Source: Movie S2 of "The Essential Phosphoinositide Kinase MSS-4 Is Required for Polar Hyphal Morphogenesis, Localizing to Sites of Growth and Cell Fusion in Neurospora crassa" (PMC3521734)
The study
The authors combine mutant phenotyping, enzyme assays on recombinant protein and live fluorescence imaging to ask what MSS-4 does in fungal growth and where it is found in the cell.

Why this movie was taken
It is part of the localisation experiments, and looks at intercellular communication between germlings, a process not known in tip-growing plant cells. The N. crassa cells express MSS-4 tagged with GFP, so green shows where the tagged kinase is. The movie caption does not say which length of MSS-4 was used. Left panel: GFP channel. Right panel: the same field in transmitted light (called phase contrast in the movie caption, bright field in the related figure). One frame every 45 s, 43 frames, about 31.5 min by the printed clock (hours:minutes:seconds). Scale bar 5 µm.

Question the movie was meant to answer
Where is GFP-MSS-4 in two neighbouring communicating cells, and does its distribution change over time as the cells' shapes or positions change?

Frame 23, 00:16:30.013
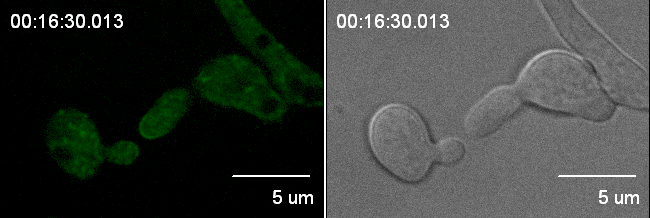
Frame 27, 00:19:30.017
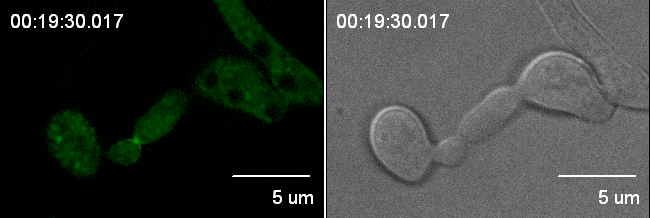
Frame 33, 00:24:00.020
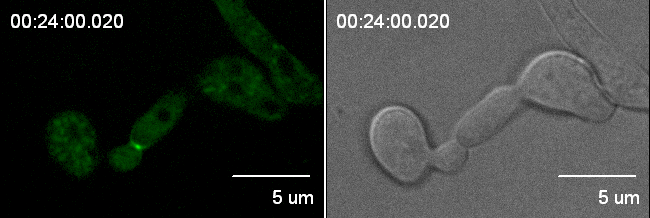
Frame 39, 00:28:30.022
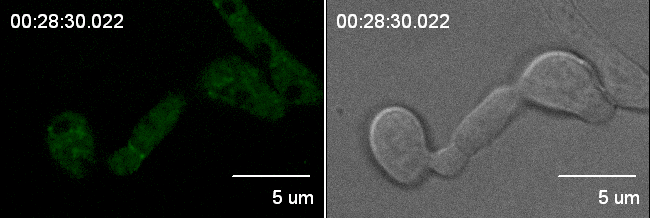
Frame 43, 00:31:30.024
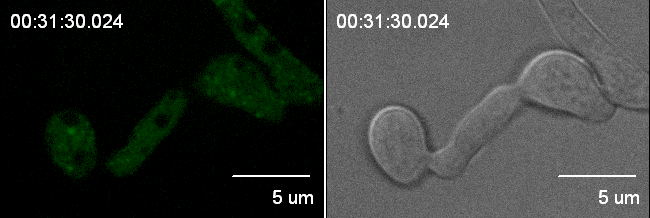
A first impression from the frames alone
The GFP-MSS-4 contact band clears from inside while foci at its rims persist and move apart. Seen: the tight band at 27:00 becomes two spots at 27:45. By 28:30 the interior is nearly empty and faint rim foci remain. The notes put their separation at about 0.6 µm, growing to about 1.1 µm by 30:45, while the boundary softens in transmitted light. Inference: the kinase may stay on membrane at the margin of a widening fusion pore, which would give a marker for the pore edge. The alternatives are loss of kinase from intact membranes, or focus drift across a ring.

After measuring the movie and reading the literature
Kinase band opens into two fading spots
In one pair of joining fungal cells, the bright band of a lipid-making enzyme between them splits into two spots that move apart and fade within about four minutes, which the source paper already describes as the enzyme expanding around the opening between the cells.

Two tests this claim needs cannot be run here. The movie has one focal plane, so a ring cannot be seen end-on, and both cells carry the same GFP, so cytoplasmic mixing cannot be timed. The one proxy, the peg-to-tube brightness ratio, shows no step.

What is seen: two Neurospora germlings touch near 19 min and build a bright band of GFP-MSS-4, a lipid kinase, at their contact. A profile line centred on the contact shows one peak in all 11 frames before the split (27-37) and two in all five frames 38-42, whichever of three line angles is used. The spots separate from about 0.6 to 1.1-1.2 µm, while the centre falls to the level of cytoplasm. The neck widens less than the spots separate. The spots are well above control windows in frames 38-39, weak in 40-42, and absent in 43.

'Persist' therefore needs narrowing. In-plane excess drops by 68-85% in 90 s, depending on threshold, and by 87% or more after that. A 42% drop between frames 28 and 29 without any split warns that intensity alone is unsteady here; the change of shape is the stronger evidence.

Focus drift does not explain the split: the stage did not move measurably between frames 37 and 38, and frames 30-33, with a similar shift and match to the late frames, show one bright peak. Cell-body brightness is the same in frames 33 and 43, so bleaching is not the cause. Transmitted-light contrast fades, but was equally low before the split, so it is weak support.

The best reading, about 80% for this one contact, is a ring at the edge of an opening fusion pore with most kinase leaving. Ring, pore and the fate of the kinase are inferred. Centre-first loss from membranes that have not merged remains possible. The septation movie, the only other one, shows the same protein's ring as two closing spots, but no fusion.

The source paper already says that GFP-MSS-4 'expanded concentrically around the expanding fusion pore' and calls its figure representative of 20 events. Figure 7 shows this pair but skips the split frames; Figures 5 and 6 show no fusion. BUD-6 rings the opening pore and then disappears, and CSR-3 forms an expanding ring. What is left as new is timing, distances and the size of the loss in one event. The finding is real, ordinary and in print.

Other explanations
(1) Kinase lost from two still separate membranes, unevenly and from the centre first: about 14%. For: most signal is lost, no mixing is shown. Against: uniform loss would leave a dimmer single band, whereas the centre clears first and peaks move outward. Centre-first loss without a pore is not excluded.
(2) Focus drift across an existing ring: about 4%. For: frames 39-43 have a 1-2 px shift and lower match to frame 37, and S1 proves nothing about this plane. Against: the split at frame 38 has 0 px shift, r 0.95, as for frames 35-36; frames 30-33 have a similar shift and match yet show one bright peak.
(3) Bleaching or display scaling: about 1%. Frames 33 and 43, in similar focus, have cell-body means 26.9 and 27.4.
(4) Spots are only neck-edge membrane: about 1%. At frame 38 they lie well inside the neck edge.

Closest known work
Nearest: PMC3521734 (source, opened): same event, same reading. Left as new: only the timing, the distances and the size of the loss in one event.
PMC3265482 (opened by passages): BUD-6 at N. crassa germling fusion 'was present as a ring during pore opening and disappeared shortly after cytoplasmic continuity'; SPA-2 similar, including dispersal; BNI-1 labels the inner perimeter of the opening pore in hyphal fusion. Same sequence, different proteins.
PMC12561907 (opened by passages): GFP-CSR-3 forms an expanding ring at germling and hyphal fusion and stays until fusion is completed. Same pattern, different protein.
PMC4238974: searched inside for 'fusion pore' and 'MSS-4', no match.

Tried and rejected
Peg/tube GFP ratio as a mixing clock: no step. Transmitted-light line contrast at a fixed site: same low values before the split. My first loss figure of 85% depended on the threshold; unthresholded it is 68%. A ring-conservation estimate (about half expected in a 0.7 µm section) is dropped because slice thickness is unknown. Cell-body rise between frames 37 and 43 as a bleaching control was confounded by refocus; frames 33 and 43 are used instead. Registration in checks failed from a slicing error and was redone; a check failed on an import. Neck widths of 0 in frames 24-26 precede contact on the sampled line. Searches for a PI4P 5-kinase at fusion pores in other fungi returned only the source.

